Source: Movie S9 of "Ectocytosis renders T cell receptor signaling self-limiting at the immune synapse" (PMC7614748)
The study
The authors use electron tomography, fixed-cell light microscopy and live imaging to follow the T cell receptor and associated molecules in mouse cytotoxic T lymphocytes (CTLs) that meet target cells, and ask what happens to the receptor at the contact between the two cells, the immune synapse.

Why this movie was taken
It is the live-imaging part of the work on diacylglycerol (DAG), a membrane lipid produced when the T cell receptor signals. The CTL expresses PKCε-EGFP, a probe that binds DAG, shown in white/grey. The target is an EL4 cell, shown in blue; the text available does not say which dye or marker gives the blue. There is one panel. Each frame is a live confocal projection of 33 z-planes, with images about 13.5 s apart for about 13 min; the printed clock runs from 0:00:00 to 0:13:01. Scale bar 5 µm.

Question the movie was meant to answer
Where is the DAG probe signal while a CTL is in contact with a target cell, and does its distribution change over time?

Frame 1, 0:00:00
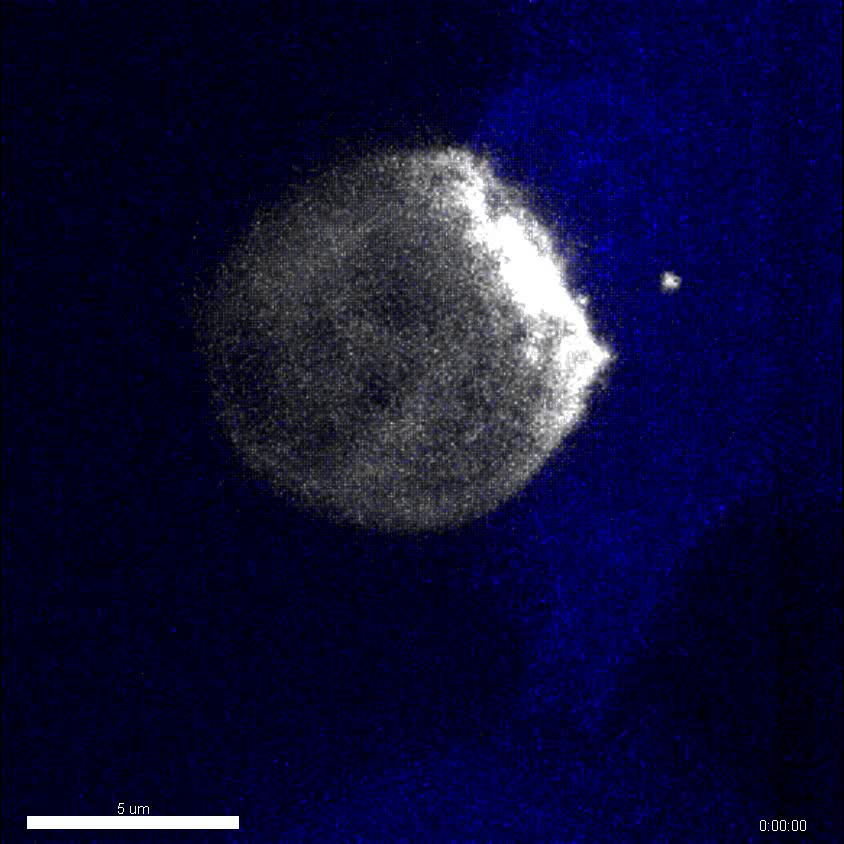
A cytotoxic T lymphocyte (CTL) is already signalling at its contact with an EL4 target when the movie opens. From other work, when T cell receptors engage their ligand, kinases downstream activate PLCγ1, which splits the membrane lipid PIP2 into IP3, which releases calcium, and DAG, which stays in the membrane. DAG recruits C1-domain proteins such as PKCs and RasGRP1, and helps draw the centrosome, and with it the lytic granules, toward the synapse. DAG kinases remove it, so a local patch reflects the balance of production, removal and membrane movement. PKCε-EGFP reports this pool by moving from cytosol to DAG-bearing membrane.

Here the probe is strongly polarised: it is concentrated along several micrometres of the target-facing side, while the rest of the roughly 9–10 µm cell holds only a dim, diffuse, probably unbound pool. The CTL membrane comes to a probe-rich point toward the target, so the interface is not smooth. A separate probe-positive particle, about half a micrometre across, lies roughly 2 µm beyond the CTL, over the target's faint signal. It may be membrane shed by the CTL, but its origin was not filmed and a projection cannot fix its depth. The experiment now asks whether the DAG-rich membrane persists, spreads, clears or leaves.

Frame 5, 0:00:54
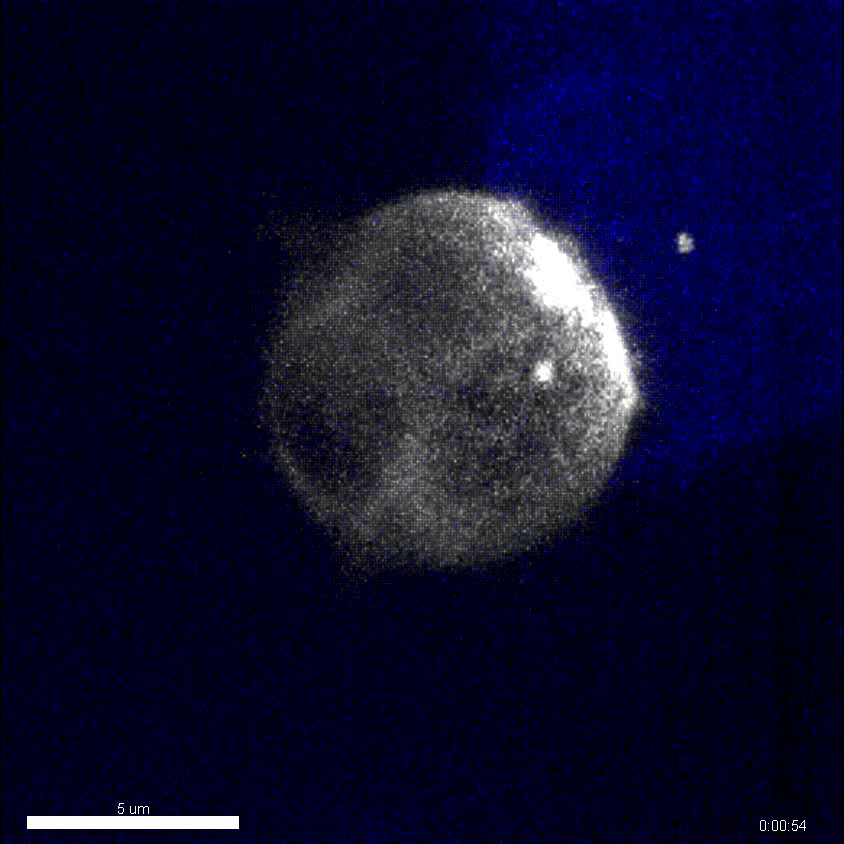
The EL4 target starts to round up and lets go of part of the CTL, which keeps signalling over a shrinking contact. At the start the target sends a tapering process along the CTL's flank, well past the probe-rich band. By 0:54 its tip has pulled back about 6 µm, and by 0:40 a gap shows between the two cells there. PKCε-EGFP stays on the side still facing the target, while the brightest part of the band shortens from about 6.5 to 5 µm, losing signal at its ends. Lost contact at the retreating end, with DAG removal or inward membrane movement, could explain this. The CTL's sharp point withdraws within 14 s, and a smaller one reforms by 0:54, which suggests a dynamic, actin-driven edge.

A probe-positive spot, already faintly present behind the band at the start, brightens and ends about 2.3 µm from the nearest edge, up from 1.4 µm at 0:14. It could be an endocytic vesicle carrying DAG-bearing membrane inward, though its formation was not seen, and in projection it could lie on the upper or lower surface.

A tiny bud on the outer face persists to 0:40, then is no longer resolved; no detachment is visible. The earlier extracellular particle stays separate while the CTL shifts about 1.4 µm in another direction, so it is probably not tethered to the CTL.

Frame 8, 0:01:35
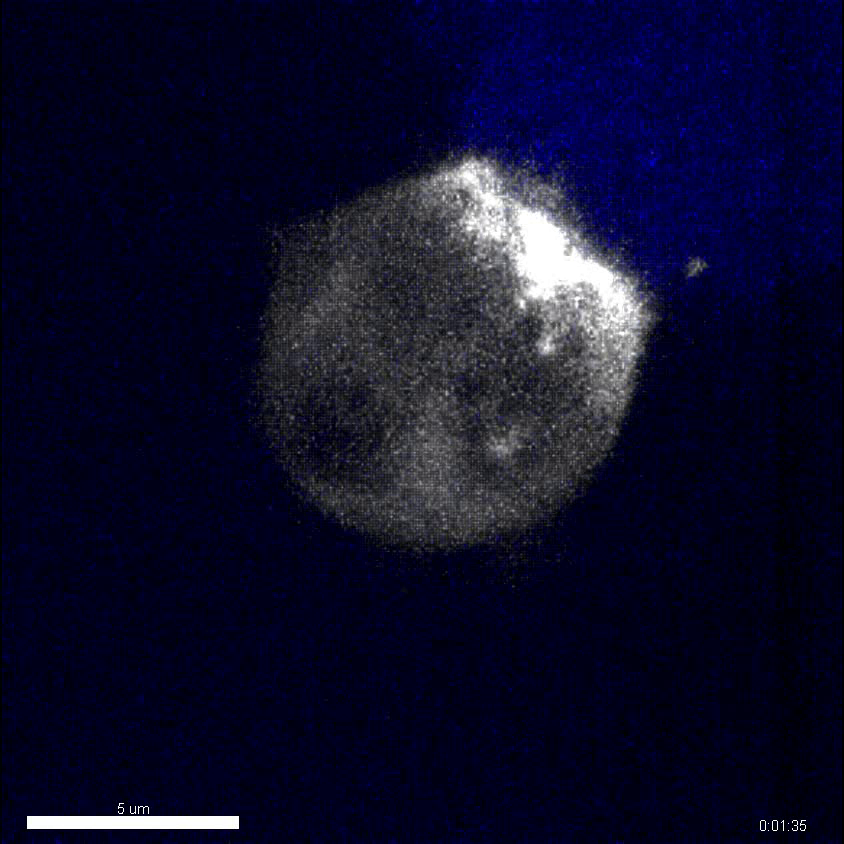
The target keeps rounding up and the CTL flattens its signalling face against it. The target's far edge retreats about another 4 µm along the contact, so the two cells meet over a shorter length, while the CTL's curved front becomes a nearly straight interface about 5.5 µm long, with a corner at each end. One corner pushes out first, by 1:08. Actin-driven spreading of the CTL could flatten the face, but so could the changing shape of the target.

The DAG-rich membrane does not keep clearing: PKCε-EGFP gathers into a deeper mass near the middle of the contact and weakens on the flank that the target has uncovered. This fits DAG made where receptors remain engaged, though folded or tilted membrane in the projection could also thicken the band.

The internal spot dims slightly and stays about 2.2 µm from the edge, which weakens the idea of steady inward transport. A diffuse probe-positive patch, over 1 µm wide, appears deeper by 1:22 and then shrinks; it may be an endosomal cluster or a surface ruffle. The extracellular particle fades to about half its brightness, perhaps moving to the edge of the imaged volume or losing probe.

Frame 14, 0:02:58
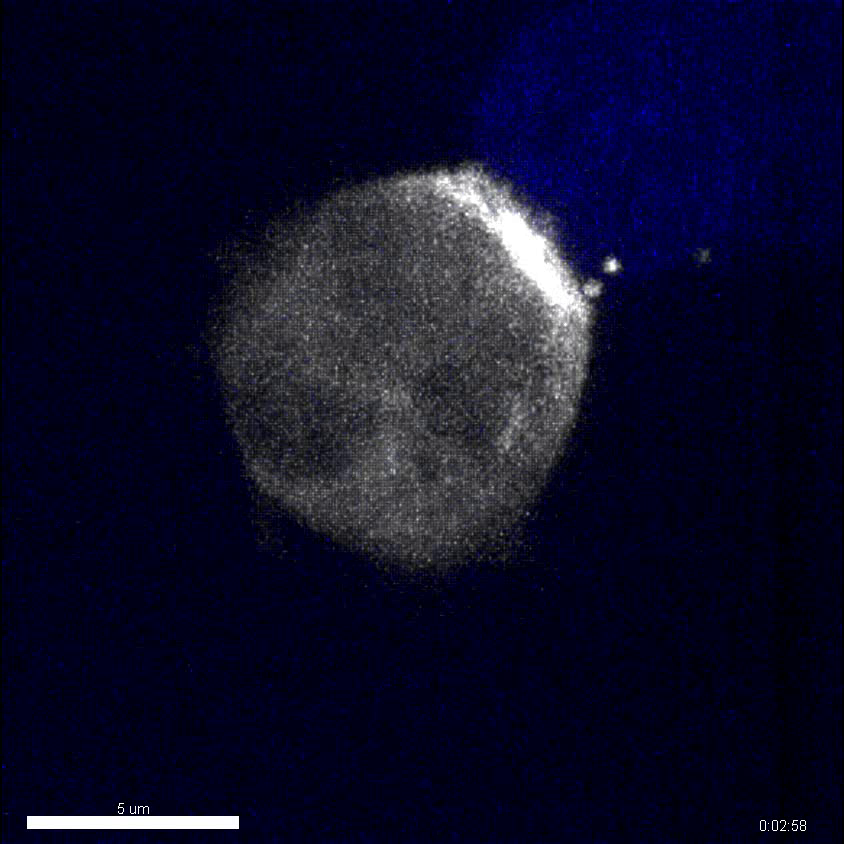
The CTL is leaving DAG-rich membrane behind at the edge of the synapse, and its DAG signal is falling. The corner of its contact face pushes out by 2:02, then draws back, and by 2:15 a particle carrying PKCε-EGFP sits where the tip had been. It stays nearly still while the cell recedes, and is about 0.8 µm from the edge by 2:58, when a dimmer one appears between it and the CTL. The first particle outshines the far thicker cytosol, so it probably carries probe-bound membrane rather than plain cytoplasm. Helper T cells shed receptor-bearing synaptic ectosomes (PMC6748831); here adhesion to the target may have held the tip until it pinched off, though a thin tether could go unresolved.

The oldest particle is still present, so shedding is now a likelier origin for it too.

The remaining DAG band thins to a streak with a bright core, and the signal above cytosol falls by about half from 1:35. The cytosol brightens by about a tenth meanwhile, which fits probe coming off the membrane and cannot be bleaching. CTLs meeting EL4 cells elsewhere lost synaptic DAG within about 4.5 min of contact in one example (PMC6162341). The internal spot disappears by 2:15 without moving deeper, offering no support for inward transport.

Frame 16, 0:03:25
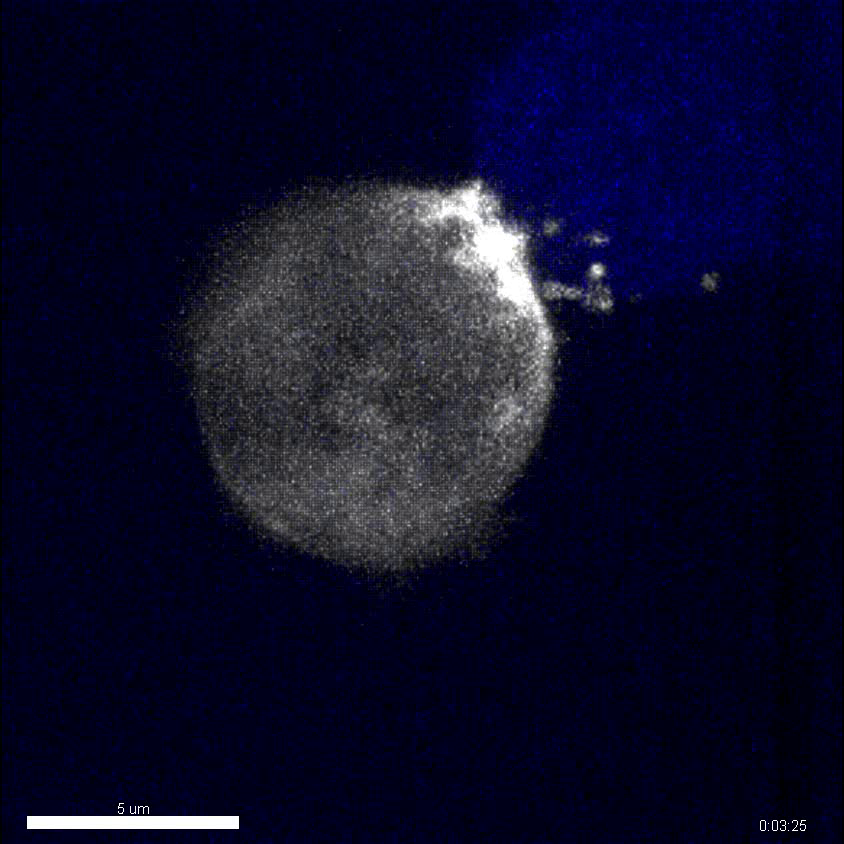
The CTL is peeling away from the target along one side of the synapse and leaving a trail of DAG-rich membrane behind. Its body draws back about 0.7 µm while the opposite corner of the contact stays beside the target, so the cell pivots about an attachment that still holds. Several dim PKCε-EGFP particles appear in the widening gap from 3:12. By 3:25 a beaded strand over 1 µm long reaches from near the CTL edge to the particle cluster. This looks like a retraction fibre: adhesion holds membrane on the target while the cortex withdraws, and the stretched tube beads and may break. A row of ectosomes budded separately would look similar at this resolution. The dim particle at 2:58 was therefore possibly part of a tether rather than already free. The first bright particle moves only slightly, and is now about 1.3 µm from the CTL.

DAG signalling holds roughly steady at the remaining contact over these 27 s, but the smooth band becomes lumpy by 3:25, with short inward extensions. Membrane folding as the contact shrinks could explain this, as could early internalisation; no vesicle separates.

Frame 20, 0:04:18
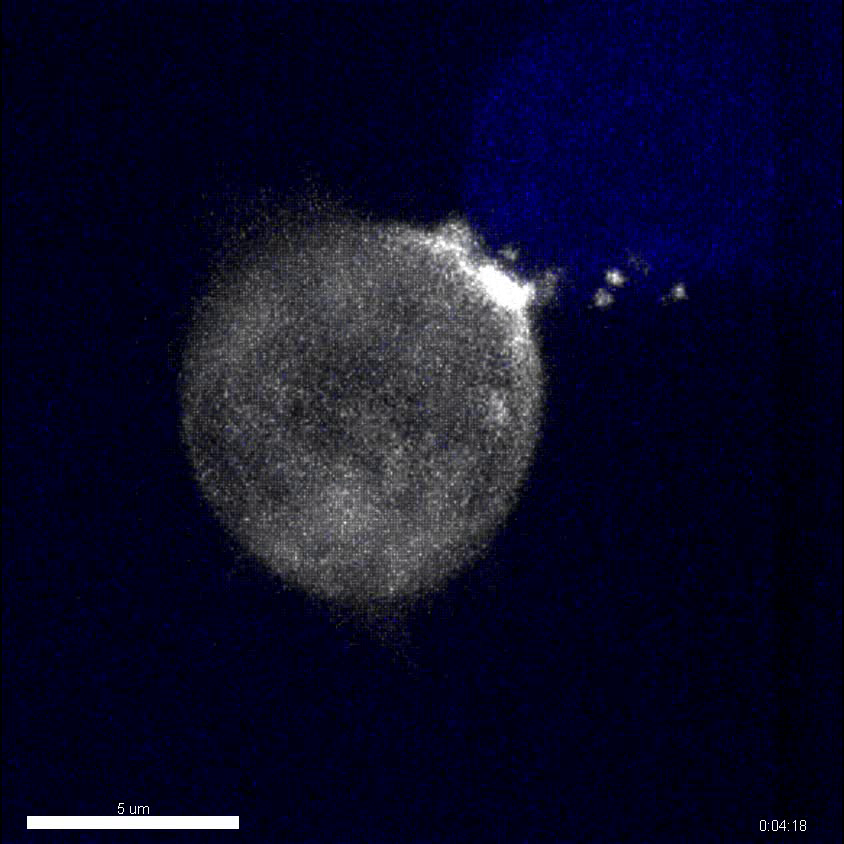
The CTL completes part of its detachment: the stretched membrane joining it to the shed particles breaks up. The strand beads near the cell at 3:38, forms a row of separate spots by 3:52, and by 4:05 a clear gap separates a short stub on the CTL from the particle cluster. The cell body draws back about 0.9 µm, and the bright particle is now nearly 2 µm from its edge, so it was probably freed by tether breakage, though a fibre too thin to resolve could remain.

The oldest particle and the bright one converge from about 2.7 to 1.6 µm. They may drift on the target membrane, or the target may be rotating beneath them.

DAG signalling weakens sharply. PKCε-EGFP bound at the contact falls by about half from 3:25, while the cytosol brightens by about a tenth, so probe is probably being released as DAG is removed; the few dim particles hold too little to account for it. What remains is densest at the corner bearing the stub, perhaps where receptors are still engaged. The band's inward extensions were gone by 3:38 without a visible vesicle separating, which favours folding over internalisation. Another small probe-positive particle lies just outside the contact at 4:18, so shedding may be continuing.

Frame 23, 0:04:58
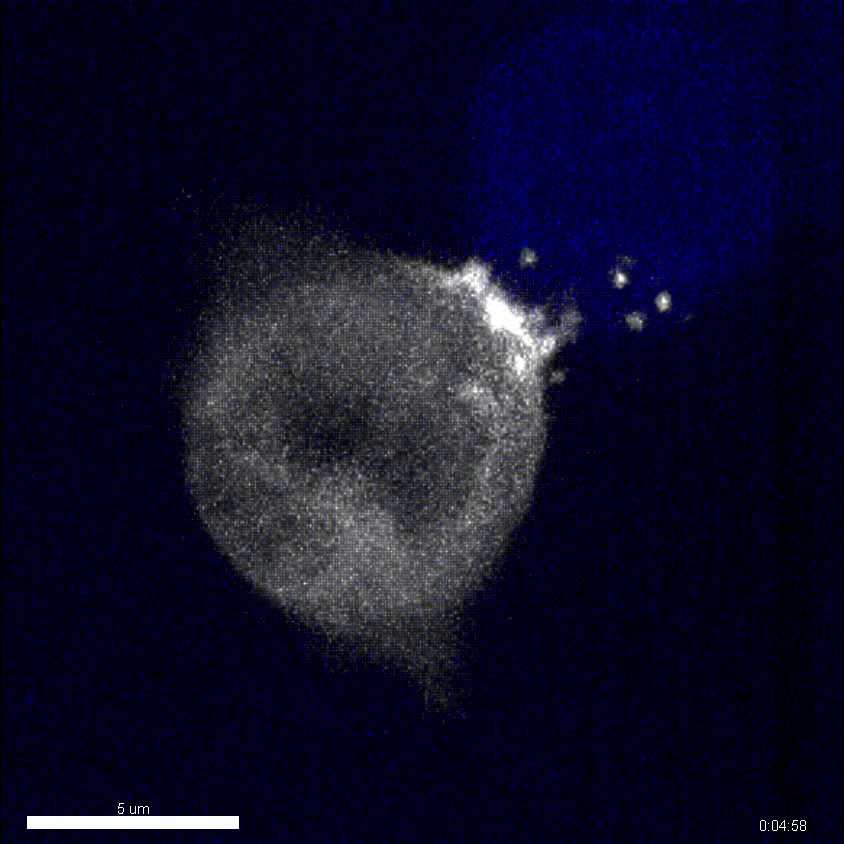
The CTL keeps pulling off the target, leaving probe-bearing membrane along the middle of the contact as well as at its corner. The small PKCε-EGFP particle first seen clearly beside the band at 4:18 shifts only about 0.5 µm, mostly along the contact, while the cell body recedes about 0.8 µm, and it is roughly 0.9 µm clear of the cell by 4:58. Dim particles were already in this gap at 3:25–3:38, so it need not be freshly shed. The corner stub grows into forked processes about 1 µm long by 4:45, probably membrane drawn out by adhesions that still hold. Another dim particle sits below their base at 4:58.

DAG signalling stops falling for the moment: a small probe-rich core persists at the level of 4:18, now flanked by bright knobs. A probe-positive spot appears just inside the corner from 4:45; it could be a vesicle or the folded base of the fork.

The rounded body becomes tapered as a dim, thin process extends about 2 µm opposite the synapse. This may be a uropod or a new protrusion helping pull the cell away.

The older particles change spacing separately, so they are probably not one linked fragment.

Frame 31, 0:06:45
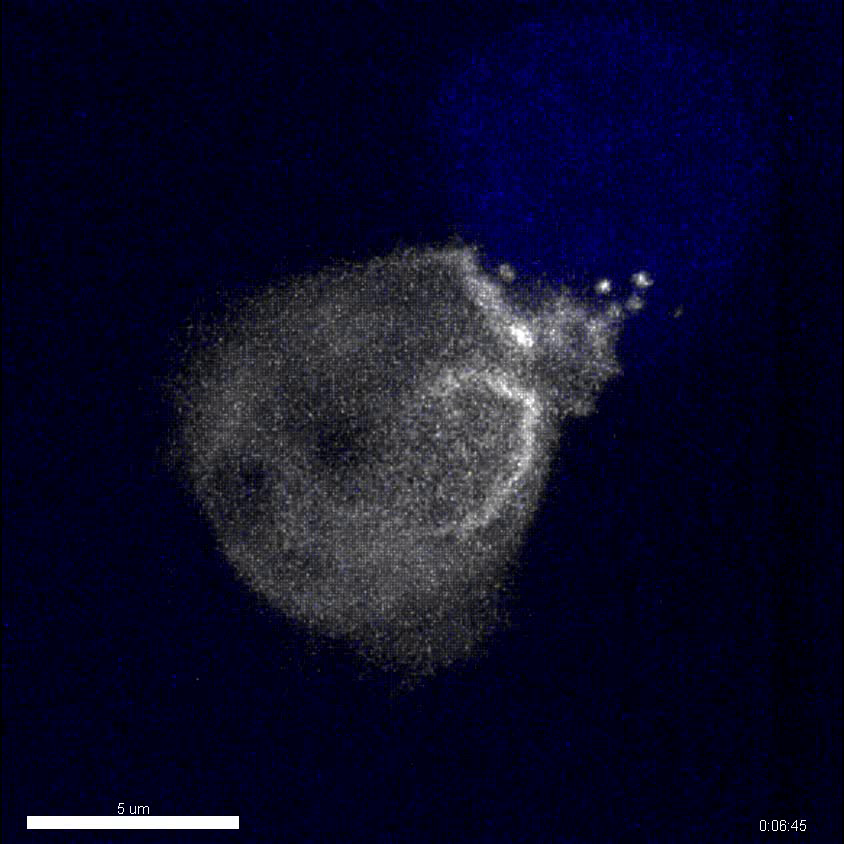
The CTL stops peeling away and begins spreading toward the target again, after its DAG signal reaches a low point. The forked process draws back by 5:38, leaving beads of PKCε-EGFP outside the corner, so stretching and shedding repeat there. By 6:32 a broad, dim sheet, probably an actin-driven lamellipodium, pushes out from that corner, reaching about 2 µm by 6:45. The rear process shortens meanwhile, so my idea of a steady pull-off now looks too simple.

At the synapse, the thick probe-rich mass thins by 6:05 to a line, then dims except near the corner. At 5:52 the probe bound above cytosol is less than a tenth of that at the start, although the whole cell's signal has dropped only about a tenth, so bleaching cannot explain it. DAG production has probably waned, though flattening of folded membrane would also thin the band.

A second probe-positive domain emerges beside it, faint at 5:38 and a C-shaped arc nearly 4 µm across by 6:32. Its size and separate appearance argue against a small vesicle leaving the synapse. It may be a ruffle or second contact on the upper or lower surface, or a large internal membrane; the projection cannot distinguish these.

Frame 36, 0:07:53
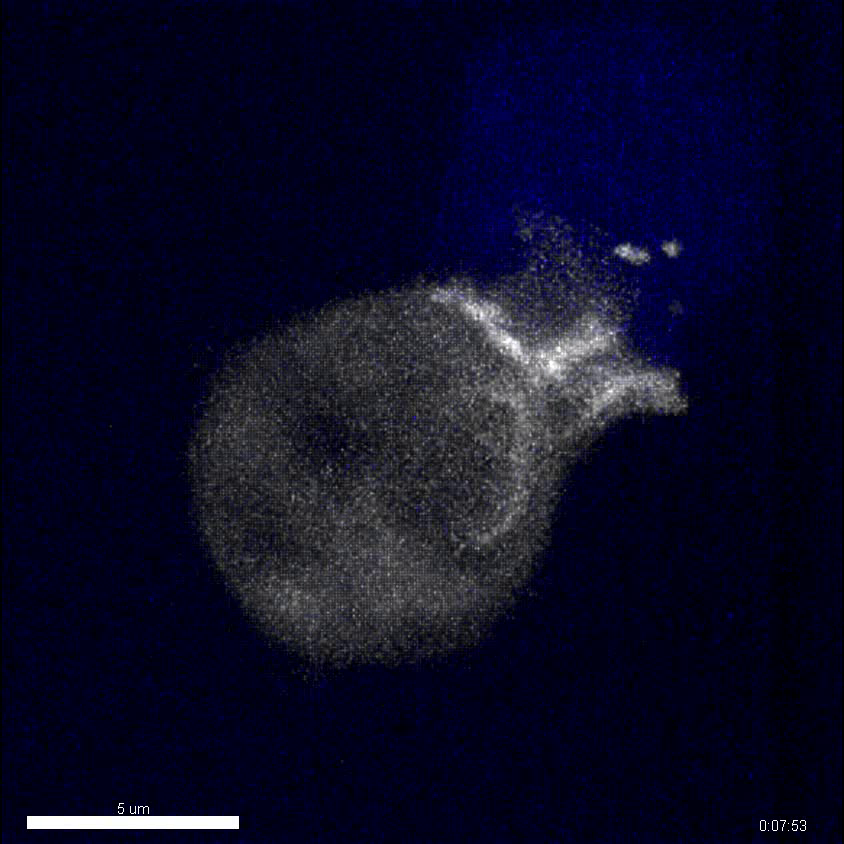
The CTL renews its grip on the target, and probe-rich membrane spreads beyond the old synapse. The sheet at the corner brightens by 7:12, and by 7:25 a dim veil fans out along the contact, reaching about 3 µm over the target by 7:53. It is probably a thin actin-driven lamella holding mostly unbound PKCε-EGFP. From 7:25 a second probe-rich band grows from the corner to about 2 µm, making an angle with the original streak. New receptor engagement there could generate DAG, though a fold or edge-on sheet would also look bright. The original streak is no brighter than at 6:45; it stands out more because the cytosol around it has dimmed by nearly a fifth, perhaps as the cell thins while spreading or as probe moves to membrane. DAG signalling at the old synapse is therefore still low.

The lobe beside this band narrows by 7:53 into a tapered process about 3 µm long. The C-shaped domain dims and straightens without breaking into vesicles, which fits a ruffle or surface contact better than internalisation, but its depth remains unknown.

The shed particles together shift about 1 µm away from the CTL, probably carried on the target's surface.

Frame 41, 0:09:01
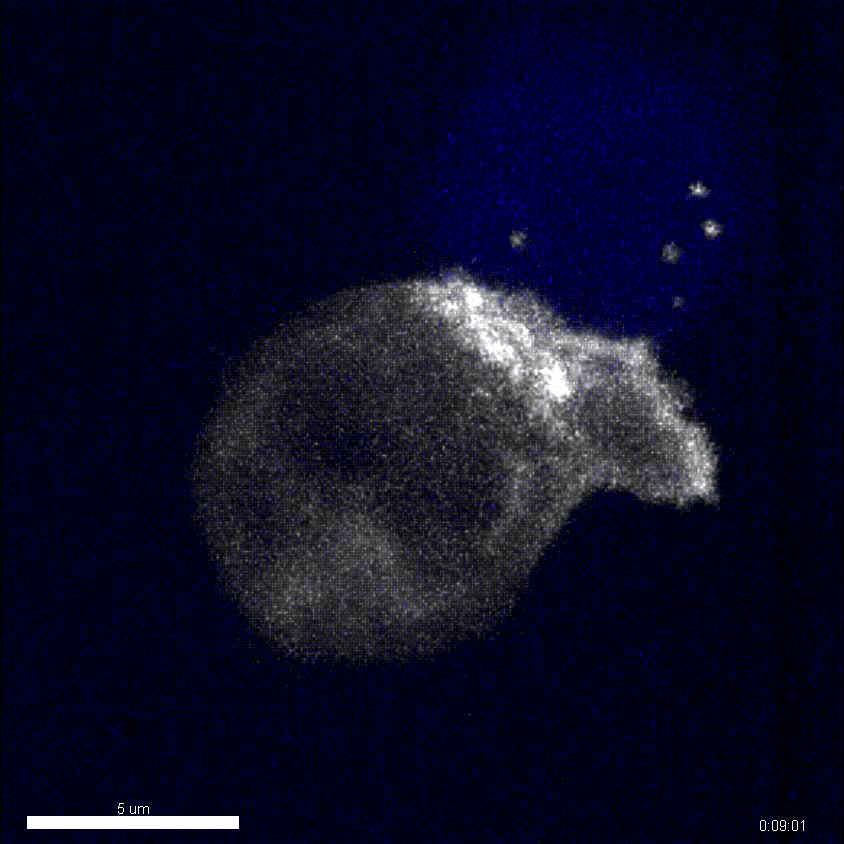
The CTL pulls in the sheet it had spread over the target, and DAG-rich membrane builds up again at the synapse. The veil gains a sharper rim by 8:06, flattens by 8:20 and collapses into crumpled folds by 8:33, probably as its actin support retracts. By 9:01 PKCε-EGFP fills a thick, lumpy band about 4 µm long, and the bound signal has roughly tripled since 7:53 while the cytosol dims a little further. This fits probe being recruited again by renewed DAG production after the second spreading, although stacked membrane would also brighten the projection. The second band I linked to possible new receptor engagement merges into these folds, so folding explains part of it.

The collapsing veil uncovers a probe-positive particle near its former tip, about 1 µm clear of the CTL by 9:01. This particle can be followed back to the one left beside the contact before 4:58; the veil spread up to it and withdrew, so no new shedding is evident here. The older particles separate further on the target side.

The neighbouring process broadens into a lobe and swings away from the target. Its outer edge becomes probe-rich although no target signal is visible there, suggesting ruffling or DAG beyond the contact. The internal-looking arc weakens and reappears without forming vesicles.

